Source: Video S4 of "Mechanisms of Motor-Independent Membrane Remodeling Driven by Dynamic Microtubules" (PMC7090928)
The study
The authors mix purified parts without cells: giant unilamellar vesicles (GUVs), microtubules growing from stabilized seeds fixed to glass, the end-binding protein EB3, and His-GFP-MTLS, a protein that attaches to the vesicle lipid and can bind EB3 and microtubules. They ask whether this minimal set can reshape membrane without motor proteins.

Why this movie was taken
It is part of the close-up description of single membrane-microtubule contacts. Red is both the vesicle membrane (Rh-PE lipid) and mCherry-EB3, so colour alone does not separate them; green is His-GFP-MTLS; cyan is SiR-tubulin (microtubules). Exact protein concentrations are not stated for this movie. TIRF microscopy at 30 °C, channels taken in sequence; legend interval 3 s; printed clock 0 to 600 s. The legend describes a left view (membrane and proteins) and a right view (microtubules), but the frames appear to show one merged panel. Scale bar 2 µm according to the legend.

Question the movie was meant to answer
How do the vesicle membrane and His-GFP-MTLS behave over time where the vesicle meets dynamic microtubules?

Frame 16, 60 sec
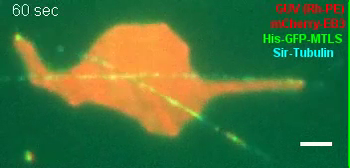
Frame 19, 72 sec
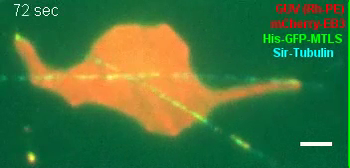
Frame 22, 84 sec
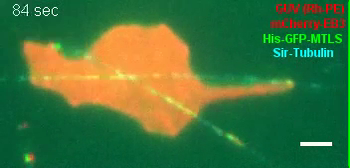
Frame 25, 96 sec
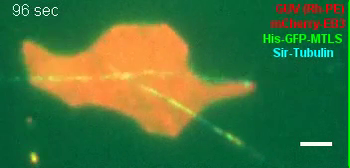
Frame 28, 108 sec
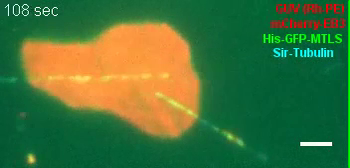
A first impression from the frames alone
Vesicle edge and oblique microtubule move lengthwise together without motors. Seen: the edge on this track and the outside patch shift outward and inward together by about 0.3-0.7 µm on several occasions (60-84, 228-240, 288-300, 492-528 and 540-552 s), and linker under the vesicle sometimes follows. Known: this mix has no motors and the seeds are meant to be fixed to glass. Inference: the membrane is clamped to the lattice and the pair slides, with membrane tension or end polymerization as possible drives. The inward shift near 300 s and the one after 504 s occur while the straight microtubule pulls membrane elsewhere, which would fit tension dragging a microtubule.

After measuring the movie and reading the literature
Loose microtubule and vesicle edge slide together
In a motor-free mix, the seed of one microtubule slides back and forth along its own length by about a micrometre and the edge of the vesicle touching that microtubule moves with it, although seeds in this assay are meant to be fixed to the glass.

Limits first: this is one microtubule in one vesicle, sampled every 12 s. Whether the whole lattice moves as a rigid rod could not be shown, and the cause is untested.

The study fixes short stabilized seeds to glass and watches vesicles deform as microtubules grow, with no motors. Here a microtubule lying obliquely under the lower right of the vesicle does not look like a fixed track. In a kymograph, the vesicle edge and a red-green patch outside wander in parallel, and both straighten in the patch's frame. In 17 of 17 steps of 0.2 µm or more the edge moves the same way as the patch. The ranges are 1.3-1.7 µm for the patch and 1.5 µm for the edge; r = 0.94 for position and 0.90 for steps, against 0.38 at most under time shifts. A stuck spot barely moves in 216-480 s (SD 0.05 against 0.28 µm), other vesicle edges stay put, and coupling fades away from the track. So this is local motion, not drift.

The patch is most likely the seed itself: seeds carry rhodamine-tubulin, and Fig 1E shows one as a persistent red bar that does not slide. SiR-tubulin at the patch moves with it (consistency 0.14 to 0.55). Against a rigid rod, the shaft between edge and patch fits the still frame as well or better (GFP 0.58 against 0.51), and short-window tracking there gives only r = 0.05-0.15, with a method that is weak even on the seed. Linker patches moving on a still lattice therefore keep some chance.

The first reader's tension idea fails as a general cause: seed and right-hand tube steps have the predicted opposite sign in 12 of 24 cases, and 9 of 13 large seed steps occur with no tube change, although 240-432 s alone fits (r = -0.76). In one event a bright tip stretches an upper-left horn at 24-72 s while the seed moves 1.3 µm the other way, and the seed returns as the tip retreats. That suggests load on a growing end pushes a loose rod back, but inner-end position did not predict displacement generally. Undirected wander remains possible.

The paper shows this vesicle in Fig S4D and S4G but follows tip enrichment and the right-hand tube; I found no remark on a mobile seed. In Video S6, a weak control, no such coupling was seen. The nearest opened work besides the source, PMC11564643, moves microtubules by tip growth with a motor protein and no membrane. The plain reading is a poorly tethered seed moving with attached membrane: a caution for assays that treat seeds as fixed, and a possible clutch-like coupling worth testing.

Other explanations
Stage drift or splicing: about 2%; fixed spot and far edges still, repeats removed.

Patches moving along a still lattice (membrane-tied linker plus an EB3 patch): about 15%. For: the shaft between edge and patch fits the lab frame as well or better. Against: SiR at the patch moves with it (0.14 to 0.55) and the red bar looks like a rhodamine seed.

Tension from the right-hand tube drags the microtubule (first reader): not supported as a general cause. Tube and seed steps have the predicted opposite sign in 12 of 24 tube steps, and 7 of 13 when the seed also moved, i.e. chance; 9 of 13 large seed steps occur with no tube change. Overall r = 0.00. It fits only 240-432 s (r = -0.76), not 0-108 s (-0.20) or 432-600 s (+0.34). About 15% as the main drive.

Thermal or flow-driven wander of a loose rod with the edge attached: not excluded, about 35% as the main drive.

Edge-led motion (vesicle shape change moves the rod): cannot be separated from rod-led motion at 12 s.

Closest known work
Nearest opened: PMC7090928 (source, read in passages): same assay and vesicle; membrane moves along fixed microtubules, and tension rises as tubes form. What is left as new is that a seed moves about a micrometre together with the vesicle edge. PMC11564643 (opened in passages): growing tips with EB3 and the kinesin HSET push asters apart; whole microtubules move by tip growth, but with a motor protein and no membrane. Abstracts only: PMC6610617 (kinesin gliding on lipid bilayers; motor-driven), PMC4557341 (KIF1A tubes from vesicles; motor-driven). Searches in checks showed no motor-free co-sliding of vesicle edge and microtubule, but only openly licensed titles and abstracts were searched. Membrane riding on moving microtubules in cells is known to me from memory only.

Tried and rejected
Drift (fixed spot in 216-480 s, three far edges). Tube tension as general cause: 12 of 24 steps with the predicted sign. Inner end reaching the crossing: weak, one of four thresholds. Short-window tracking of shaft and under-vesicle linker: r 0.04-0.38, and weak on its positive control (0.51-0.71), so neither for nor clear against. SiR whole-window tracking hit its search limit in several frames; some large steps disagree, e.g. 588-600 s seed -5.3 px, SiR 0. Horizontal microtubule: r = 0.00 with seed steps, matching noisy.

